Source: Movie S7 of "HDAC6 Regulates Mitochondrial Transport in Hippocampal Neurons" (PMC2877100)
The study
The authors film mitochondria in axons of cultured hippocampal neurons (rat, according to the methods for mitochondrial isolation) and test whether drugs acting on the tubulin deacetylase HDAC6, or on the Akt-GSK3β signalling pathway, affect mitochondrial transport.

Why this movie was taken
It is the one-hour pre-drug recording for the niltubacin experiment. Niltubacin is an analog of the HDAC6 inhibitor tubacin that does not itself inhibit HDAC6, used as a control compound; none has been added yet here. Mitochondria are labelled red with MitoTurboRFP, delivered by lentivirus. Single panel, widefield fluorescence, 63× oil objective, showing a segment of axon that runs diagonally from upper left to lower right. One frame about every 10 s, 360 frames; the printed clock (h:min:s) runs from 00:00:00 to 00:59:49. No scale bar is shown, and the direction of the cell body is not stated.

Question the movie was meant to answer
How do the labelled mitochondria in this axon segment behave over one hour without drug, as a baseline for comparison with later recordings?

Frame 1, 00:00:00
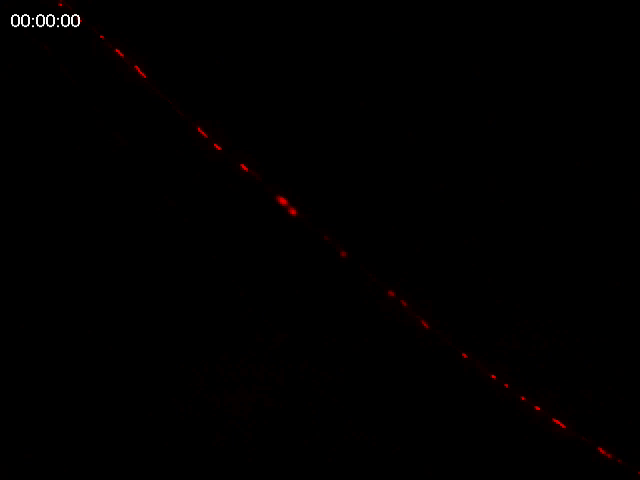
This axon keeps its mitochondria as separate, short organelles strung along a thin process, where they make ATP and buffer calcium locally. MitoTurboRFP marks about twenty of them, from dots to short rods lying parallel to the axon, as expected for organelles confined beside longitudinal microtubule bundles. They sit singly or in loose groups, with long stretches between them that hold little label.

In other work, kinesin-1, coupled to mitochondria through Miro and TRAK adaptors, drives them toward the axon tip, and dynein carries them back toward the soma. Most axonal mitochondria are nevertheless parked at any given time, some held by anchors such as syntaphilin. HDAC6 removes acetyl groups from tubulin, and acetylation has been linked to motor binding, so inhibiting HDAC6 could alter this traffic. Niltubacin should leave HDAC6 active; this recording supplies the untreated baseline for that control.

One frame cannot separate moving from docked mitochondria, and because the soma's direction is unknown, later movements cannot be called anterograde or retrograde. The population looks well dispersed, without a long network or a massive pile-up. The bright, broad pair near the middle may be mitochondria gathered in a varicosity, or simply lie out of focus, as their soft edges suggest.

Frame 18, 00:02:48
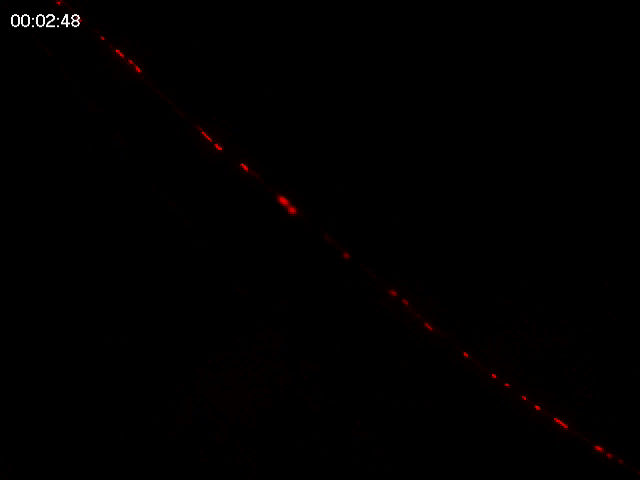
Most mitochondria here stay parked: nearly all keep their places and spacing for almost three minutes, which suggests docking, although docking and weak motor engagement look alike. No organelle makes a sustained run through the segment.

A few shift locally, and not all the same way, so drift of the whole axon cannot explain it. The rod in the upper third creeps toward the lower end and nearly closes the gap to its neighbour, gradually and by less than its own length. That is far slower than the sustained motor-driven runs described in other work, so it probably reflects brief or opposed motor pulling. Farther up, a whole rod steps the opposite way by roughly half its length between about 2:00 and 2:40: its lower end retreats while its upper end advances, as a short motor burst would produce. It now looks beaded, perhaps through stretching under that pull, fission or separation of two abutting organelles. Near the lower end, a short mitochondrion draws away from its neighbour, also toward the upper end.

The bright middle pair softens and resharpens in place, which favours defocus for its breadth without excluding a varicosity.

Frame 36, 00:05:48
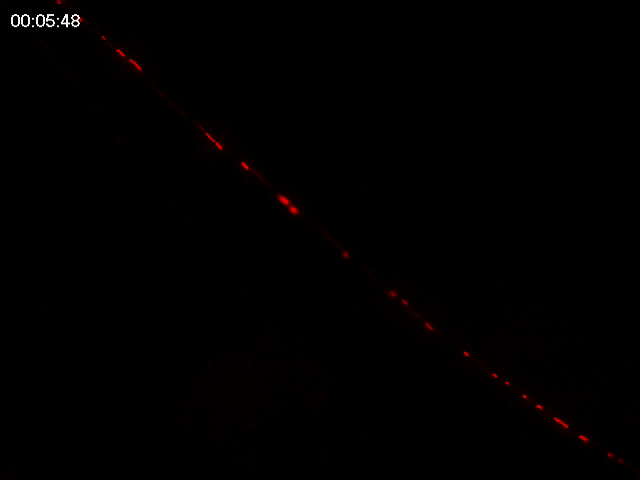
One mitochondrion near the lower end has probably gained net motor pull. The short organelle that had begun drawing away from its neighbour makes most of its move in a single step of roughly its own length, between about 3:48 and 4:18. It then creeps on toward the long rod up the axon. Its former neighbours and that rod hold position, so the organelle moved within the axon. This jump-and-slow pattern fits brief motor engagement followed by opposing motors or tethering, though whether kinesin or dynein pulled is unknown.

In the upper third, the creeping rod meets its neighbour by about 5:18, and the two now look continuous. This could be fusion or end-to-end contact too close to resolve; a matrix-mixing test would be needed to decide. Farther up, the beaded rod looks continuous again, which weakens the earlier fission or separation reading and favours a single organelle changing shape, or abutting ones.

Most of the rest stay parked.

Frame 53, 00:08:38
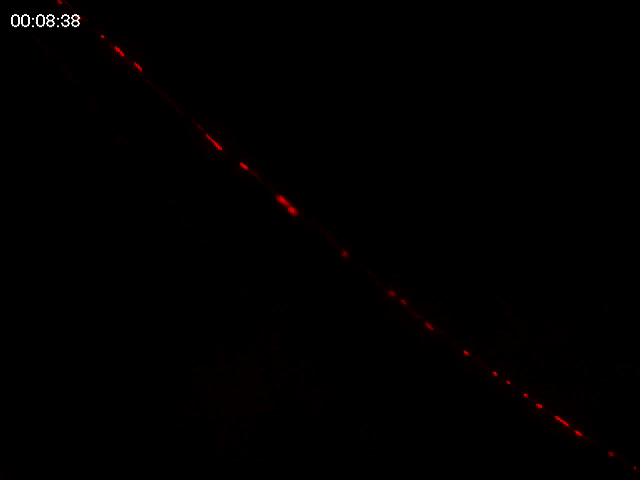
Mitochondria in the uppermost group have probably changed partners. The rod that had regained a continuous outline loses its upper half between about 7:18 and 7:38. That piece first appears joined to the neighbour farther up, then a clear gap opens, leaving only a short remnant. This revives the separation reading that the last note weakened. Drp1-driven fission followed by fusion or contact with the neighbour would explain it, but so would two abutting mitochondria sliding apart.

Motors probably pull both ways near the lower end. The short organelle keeps creeping up the axon and almost reaches the long rod. Beyond it, the outer member of the last pair jumps the opposite way between about 6:48 and 7:18, while its partner stays put. Such local bidirectional movement is expected if kinesin and dynein are both available.

The merged rod remains continuous, consistent with fusion or stable contact. Most others stay parked.

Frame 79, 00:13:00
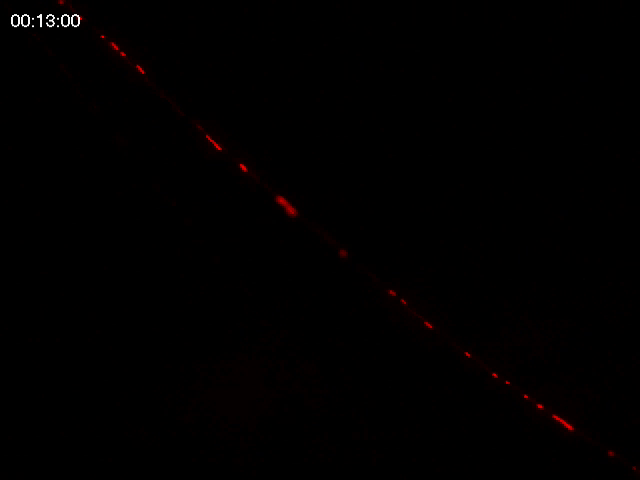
Two mitochondria near the lower end have now met and may be fusing. The short organelle still lags behind the long rod at 10:08, narrows the gap through 10:48 and 11:30, and by 12:18 forms one uninterrupted rod with it. The joined rod is about as long as the two parts together, and the long rod's far end hardly moves, so the short one did most of the travelling. Slow approach and end-to-end contact would bring mitofusins on the two outer membranes together, with OPA1 then joining the inner ones. Tight abutment without matrix mixing would look the same.

In the uppermost group, the joined mitochondrion separates again: a notch by 9:18 becomes a clear gap, and its upper part shifts slightly up the axon. This weakens stable fusion there and favours transient contact, though new fission is possible. The remnant below creeps the other way.

Nearly all the others stay parked, and no sustained run appears. The middle pair's blending into one broad shape comes with softening, so it is not evidence of fusion.

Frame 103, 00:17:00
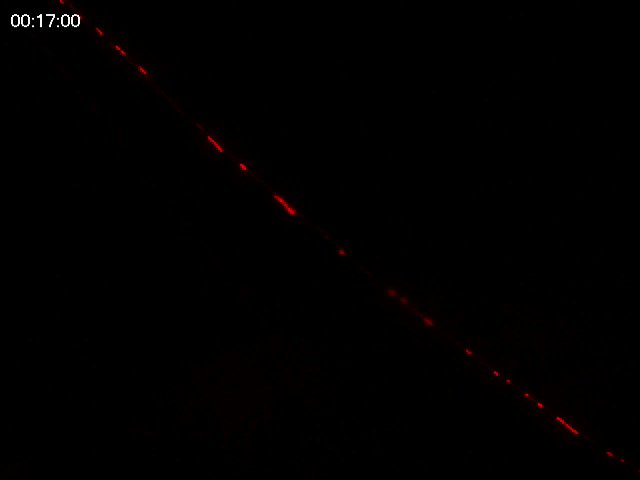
The newly joined rod near the lower end behaves as one mitochondrion, shifting a few tenths of its length farther down the axon while its neighbours hold position. Both its ends move together, so its parts are fused or firmly coupled, with motors or a shifting tether carrying the whole unit.

Beyond it, motors probably carry two small mitochondria back up the axon from the field edge. The outermost organelle and another close behind it start back at about 14:50. By 16:08 one lies in the outermost organelle's old place, and the stationary partner holds about a third more label than before, as if the second had stopped against it. An opposing motor taking over would explain the outermost organelle's reversal, though which of the two is which cannot be told.

In the uppermost group, a small piece leaves the upper rod around 14:18 and joins the dot above, which is elongated by 15:00; the remainder stays set off from the dot below by a narrow gap. Fission and fusion, or sliding and contact, would explain the exchange.

The middle pair sharpens into one slender, apparently continuous rod, so its breadth was defocus and no varicosity is needed. The rest stay parked.

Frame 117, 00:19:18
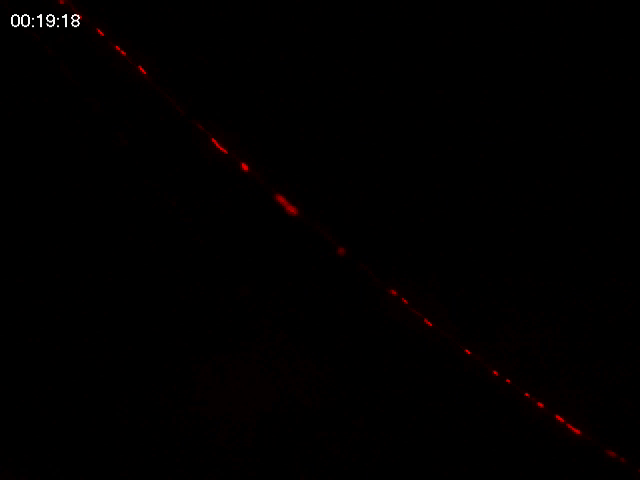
The joined rod near the lower end probably divides: a notch in its upper third from about 17:18 to 17:48 becomes a clear break by 19:18. The short upper piece stays put while the longer lower piece slides slightly down the axon. Drp1-driven constriction, helped by motor tension, could do this. The longer partner had lain on the upper side when the two met, so the break seems not to fall at their old junction. That modestly favours true fusion followed by fission elsewhere, though slippage of abutting organelles cannot be excluded.

The merged rod in the upper third creeps about a quarter of its length down the axon and stays continuous, moving more than its nearest neighbour. Weak or opposed motor pulling would explain so slow a shift.

The rest stay parked, including the outermost organelle beside its partner. The middle rod's broadening is defocus rather than swelling. Overall, the baseline remains local rearrangement without a sustained run.

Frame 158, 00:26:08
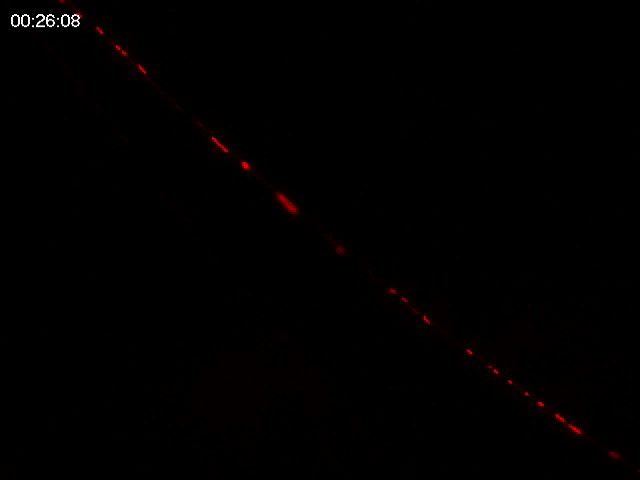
One small mitochondrion now makes a sustained run up the axon, the first seen here, probably because one motor type dominates. It emerges from the upper side of the outermost pair's stationary partner at about 19:28, and the partner's label drops back to its earlier level, so it is probably the small organelle that had joined the partner after 16:08. It passes the divided rod, pauses for about a minute in the string of small organelles, at 22:48–23:38, and again against another dot farther up before emerging just above it by 26:08. Pauses included, it covers about five middle-rod lengths in under seven minutes. The parked mitochondria it passes keep their places, so the motor drive acts on it alone.

The outermost organelle and its partner become one compact body in a single step at about 21:28, while their combined label is conserved. The outer one has therefore joined or covered its partner rather than left the field; fusion and overlap look alike.

The divided rod's two pieces stay close neighbours, with a gap at 26:08, so no stable rejoining is evident. The merged rod in the upper third remains continuous and stationary. Nearly all the others stay parked.

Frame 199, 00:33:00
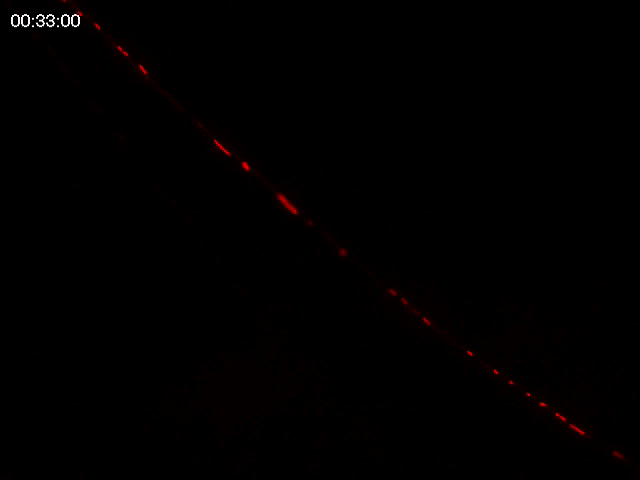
The small traveller keeps running up the axon, with one motor type still dominating. The tiny piece just above a string dot at 26:08 leaves it, threads past the rest of the string, and by 30:38 lies between the string's upper three dots and the dim dot below the middle rod. It is beside that dim dot by 31:48 and close to the middle rod by 33:00. It covers about eight to nine middle-rod lengths in under seven minutes, faster than before because it makes no long pause. Its place advances nearly frame by frame on both sides of each parked organelle, so one traveller slipping past is far likelier than repeated fusion and release of different pieces. The direction never reverses, as expected when the opposing motor is disengaged rather than pulling. Because the soma's side is unknown, kinesin and dynein cannot be told apart.

The merged rod creeps nearly a fifth of its length down the axon while its neighbour stays put, so it was pausing rather than firmly docked. Near the upper end, a short mitochondrion shifts up the axon after 31:48. Most others remain parked.

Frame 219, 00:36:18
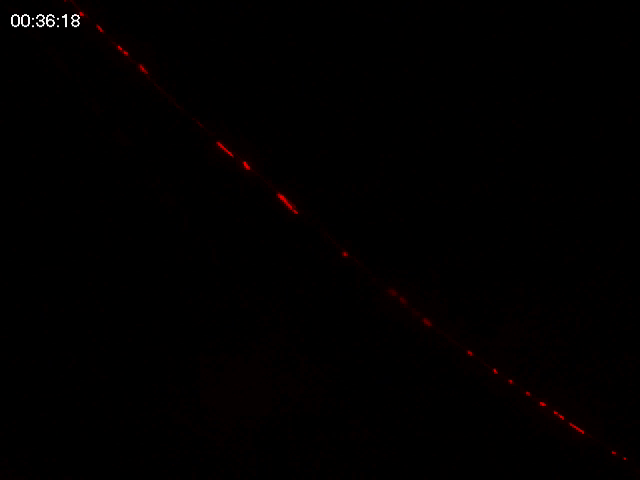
The small mitochondrion continues its run up the axon, with one motor type still dominating. It reaches the middle rod's lower end by 33:30, cannot be resolved beside it at 34:08, and emerges above it by 35:08. By 35:48 it lies just below the merged rod's bright neighbour, some two and a half middle-rod lengths from where it was at 33:00. It emerges when its earlier pace predicts, which favours one traveller passing parked mitochondria, perhaps on another microtubule track. Brief fusion with the rod, then release of a piece from its other end, is less likely. By 36:18 it is no longer distinct, probably overlapping or joining the bright neighbour.

The merged rod creeps slightly farther down the axon and nearly all the others stay parked, so this transport is selective.

Near the lower end, the compact body draws out and parts into two by about 34:00, before the focus sharpens, so the outer organelle has probably moved off its partner again. Contact or overlap for about twelve minutes explains this more simply than fusion followed by fission.

With sharper focus by 36:18, a small knob is set off by a notch at the middle rod's lower end, either an early constriction or a separate small mitochondrion.

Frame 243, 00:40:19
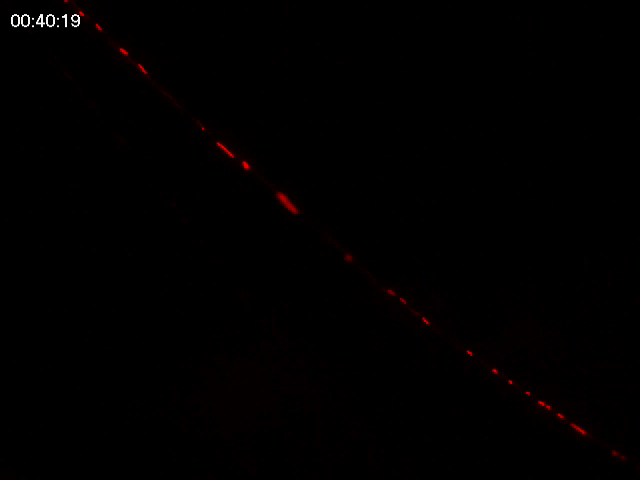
The small traveller has slowed among the parked mitochondria and then carried on, so its motor drive is interrupted rather than lost. After being hidden at the bright neighbour it shows briefly at 37:08 in the gap below the merged rod, cannot be resolved against that rod for two minutes, and emerges from the rod's upper end at 39:09, where it stops again. The merged rod keeps its length, which argues against a piece split from it. In zebrafish axons, moving mitochondria likewise tend to pause near a stationary one and then resume in the same direction [PMC6579510].

Near the lower end, a small mitochondrion probably switches partners. The upper piece of the divided rod looks two-part at 36:18; its upper part lies between neighbours at 37:00, reaches the dot farther up the axon by 37:38, then stays beside it through 40:19. Fission followed by a short motor-driven step would explain this, as would separation of two abutting organelles; a narrow notch argues against clear fusion with the new partner.

In the uppermost group, two pieces close up between 38:18 and 39:01 into one compact rod, through renewed fusion or contact. The dim dot below the middle rod creeps slightly down the axon. The outermost two remain separate, and most others stay parked.

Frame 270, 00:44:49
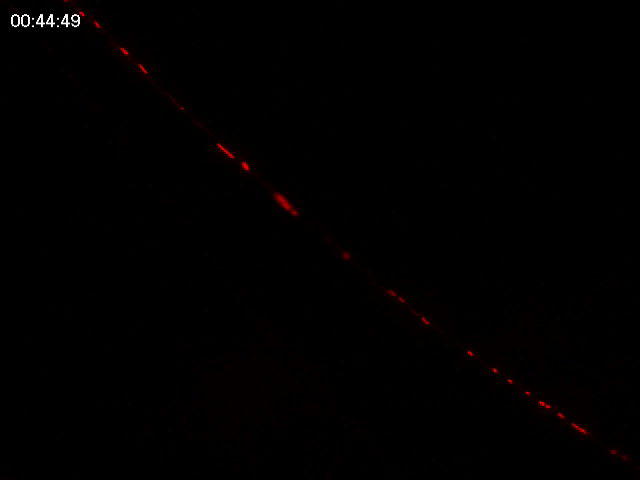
The small traveller above the merged rod moves again, probably because its motor gradually wins over opponents or a tether. It stays put until about 41:01, creeps up the axon by 42:39, pauses through 43:19, then covers roughly one merged-rod length by 44:49. The merged rod holds position and keeps its length, so the mitochondrion moves within the axon. It resumes in its former direction after each halt, so the pauses do not reverse it and the same motor type probably re-engages.

At the middle rod's lower end, the knob seen at 36:18 stands out again from about 41:50 and is still notched off at 44:49. Its persistence at one site through changes of focus favours a small separate mitochondrion or a completed division over a passing constriction.

The dim dot below creeps slightly back up the axon, reversing its earlier shift, as expected with weak or opposed pulling. The outermost two mitochondria stay distinct, further weakening any stable fusion between them. Nearly all the others stay parked.

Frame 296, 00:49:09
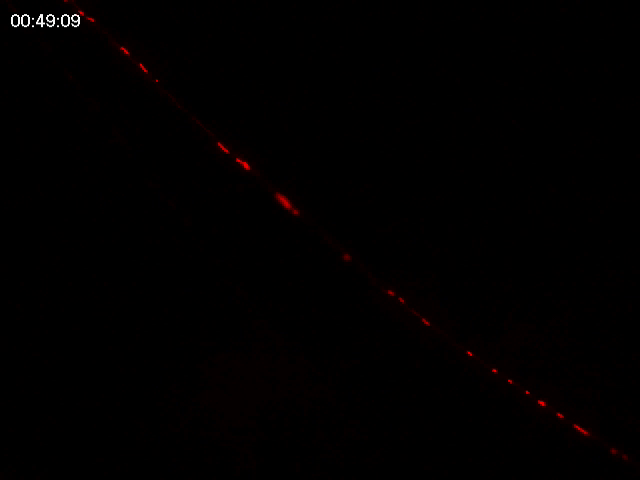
The merged rod in the upper third probably divides and hands part of itself to its neighbour. The rod is intact at 45:31, but by 46:19 it has lost roughly its lower third, and a matching small piece lies between it and the bright neighbour. The piece edges down the axon and looks joined to that neighbour by 49:09. Fission, motor pulling and then fusion or contact would explain this, as would abutting mitochondria changing partners. The rod had stayed continuous for about forty minutes, so any coupling was durable but not permanent.

The small traveller covers nearly two merged-rod lengths up the axon, slowing until it stops just below the next parked rod by 47:39 and holding there. A tether, a local stop signal or opposing motors could halt it.

Near the lower end, the partner-switching mitochondrion and its dot close into one compact body by 47:01, again through fusion or tight contact. In the uppermost group, a short rod begins to move up the axon after 48:31. The middle rod's knob stays notched off from it, and most others stay parked.

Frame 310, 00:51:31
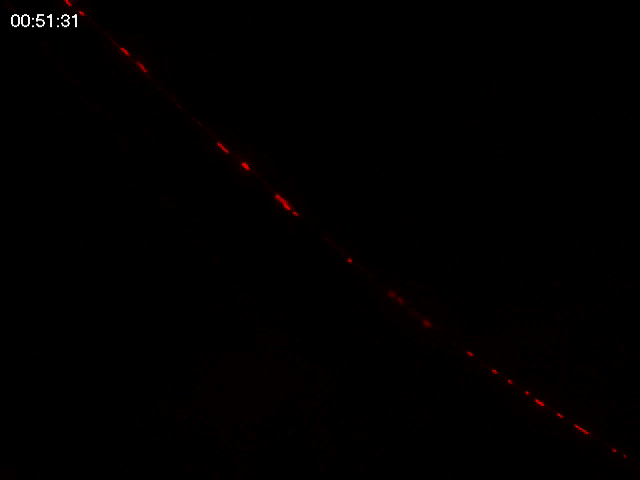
A short rod in the uppermost group makes a fast directed run up the axon, probably as one motor type takes full control after long parking. Between about 48:50 and 49:50 it covers some four of its own lengths, passing a parked organelle, and reaches the end organelle at the field edge.

The small traveller meanwhile probably fuses with, or comes to lie alongside, the parked rod where it had stopped. It is still distinct just below that rod at 49:31 but gone by 50:01; the rod is then longer, and by 51:31 it reaches farther up the axon. Nothing emerges on the far side, so the halt now looks like a pause before contact. In fly axons, most observed fusion and fission likewise pairs a moving mitochondrion with a stationary one [PMC4705540].

The piece split from the merged rod also draws in. It still projects from the bright neighbour at 49:31, but by 50:19 only one compact body remains, as expected if the two fused and rounded up, though overlap would look similar.

As the middle rod sharpens, a narrow gap sets off its knob more clearly, supporting a separate small mitochondrion or a completed division. The dot below creeps slightly down the axon again. Most others stay parked.

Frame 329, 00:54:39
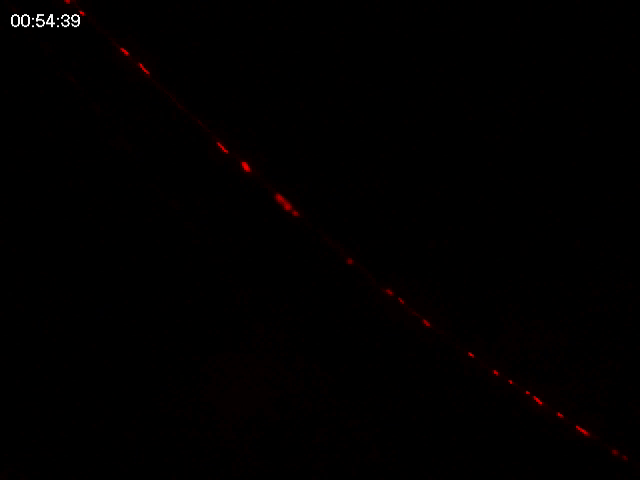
Nearly all mitochondria stay parked, with only weak or tether-limited motor pulling. The uppermost of the string's three upper dots edges up the axon by less than its own length, mainly between 53:01 and 54:09. Its nearest neighbour barely moves, so the gap widens.

The compact body near the lower end, formed when the partner-switching mitochondrion closed on its dot, creeps the opposite way to its neighbours' slight shift by 53:01, nearing the dot above. It moves and stays continuous as one unit, consistent with fusion or firm coupling.

The rod that absorbed or overlapped the traveller shifts slightly back down the axon while the rod above holds still. No separate traveller reappears, modestly favouring fusion over a passing overlap. At the upper field edge, the end organelle shows less of its length and has probably slid up the axon, partly out of view.

The middle rod's knob keeps its place, so any completed division has not led to separation; the rod's broadening is defocus. No sustained run occurs.

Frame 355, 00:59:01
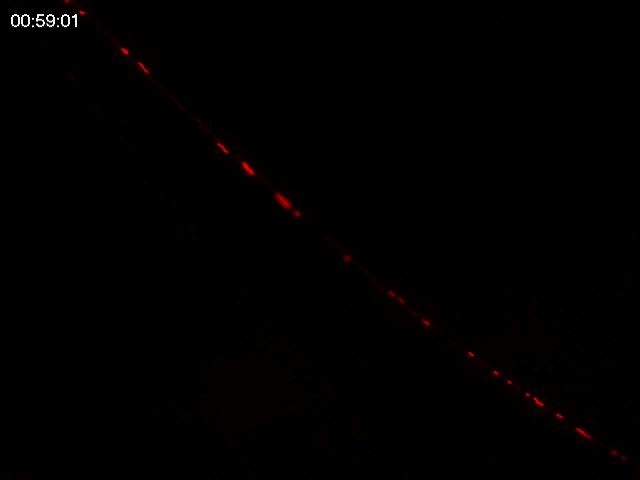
The bright neighbour of the merged rod probably stretches as motors or a shifting tether pull on one end. The compact body at 54:39 becomes a distinct rod by about 56:09 and stays that way to 59:01; its upper end hardly moves while its lower end reaches down the axon. It had earlier taken in or covered the merged rod's piece, so a fused mitochondrion relaxing from its rounded form fits, but so would two overlapping organelles sliding partly apart.

The uppermost of the string's upper three dots creeps back toward its neighbour, undoing part of its earlier shift. The dim dot above moves slightly the other way, mostly after 57:31. Such small, opposed reversals suggest weak pulling against a tether. The middle rod's knob now lies slightly farther from it, favouring a separate mitochondrion.

Near the hour's end, the pre-drug baseline is mostly parked mitochondria, with slow local exchanges and rare directed travel.

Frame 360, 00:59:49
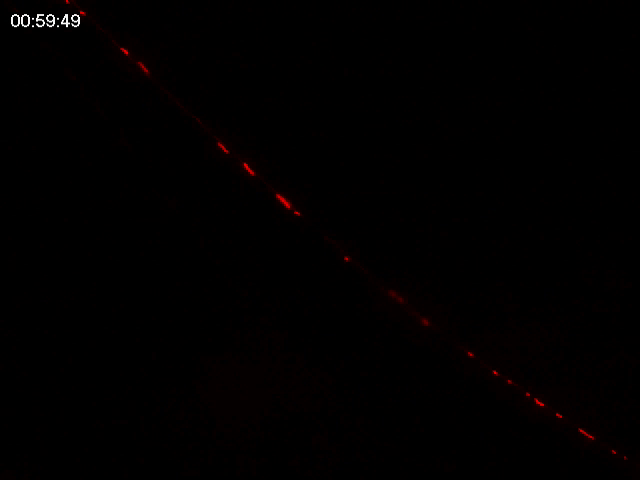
Mitochondria stay parked to the end of the hour, apart from one brief local pull. The long rod just above the outermost pair, probably the lower piece of the divided rod, slides about a fifth of its length down the axon between about 59:09 and 59:31, then holds. Both its ends shift and its neighbours stay put, so a short burst of motor force or a slack tether probably moved the whole organelle.

The middle rod regains a slender outline with the knob still set off by a narrow gap, again favouring a separate mitochondrion. The string's upper two dots blend only through defocus, not fusion.

The pre-drug baseline is therefore a dispersed, mostly stationary population, with small steps both ways, frequent contacts and separations, and one probable longer-range traveller. With so few runs, a later fall in transport would be hard to detect in this segment alone, whereas a rise should stand out.

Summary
The axon keeps its mitochondria as short, separate units, and known work assigns their movement to kinesin and dynein, opposed by tethers such as syntaphilin. Here most stayed parked: the string of small mitochondria below the middle rod kept nearly the same sites from 00:00 to 59:49. A few crept or stepped in either direction, usually by less than two body lengths. These short moves brought neighbours together and apart. A rod in the upper third met its neighbour by 5:18, stayed continuous for about forty minutes, then lost a piece by 46:19 that joined or overlapped the mitochondrion below. Near the lower end, two mitochondria joined by 12:18, moved as one by 17:00 and divided by 19:18. The main transport event was one small mitochondrion that left the outermost pair at 19:28 and ran up about four-fifths of the visible axon, always in one direction, passing or pausing at nearly every parked organelle. It halted by 47:39 and was no longer separate from a parked rod at 50:01. A short rod in the uppermost group made a second, brief run at 48:50–49:50. Fusion, fission and close contact cannot be fully separated with one label.

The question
Without drug, the labelled mitochondria formed a dispersed, mostly stationary population with small steps both ways, frequent contacts and separations, one long trip up the axon and one short fast one. The movie answers the descriptive question clearly for this segment: 00:00, 33:00 and 59:49 show the retained sites, 19:28–50:00 and 48:50–49:50 the travel, and 5:18, 12:18, 19:18 and 46:19 the exchanges. As a quantitative baseline it answers only partly: it is one axon without scale or soma direction, frames 10 s apart can miss fast passages, and very faint spots creeping the opposite way are too dim to identify. It cannot show any effect of niltubacin, and with so few runs a decrease would be hard to detect.

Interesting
1. The joined rod near the lower end broke at 17:18–19:18, apparently away from its old junction. This could mean true fusion followed by fission elsewhere. Confidence is low, because the upper piece itself came apart by 37:38, so the rod may have been a chain of abutting mitochondria that slipped. Photoactivating matrix GFP in one partner would show whether contents mix; losing Drp1 activity should prevent a true division.

2. The traveller slowed or paused at several parked mitochondria, among them string dots (22:48–25:48), the bright neighbour and merged rod (about 36:00–41:00) and a last rod (47:39), and until that last rod always resumed in the same direction. Tracking in zebrafish axons found the same: more pausing near a stationary mitochondrion, and persistence of direction after a pause [PMC6579510]. Contact or a local signal such as calcium may halt movement. That it is one organelle is well supported by its continuous path; the cause of the pauses is a guess. Faster dual imaging with a calcium sensor, plus calcium-insensitive Miro, would test this.

3. Many mitochondria kept their sites for an hour while the upper-third rod crept about one rod length down the axon. Stable sites may be presynaptic, with tethering of different strengths. The difference in mobility is clear; its cause is a guess. Synaptophysin co-labelling and syntaphilin knockdown would test it.

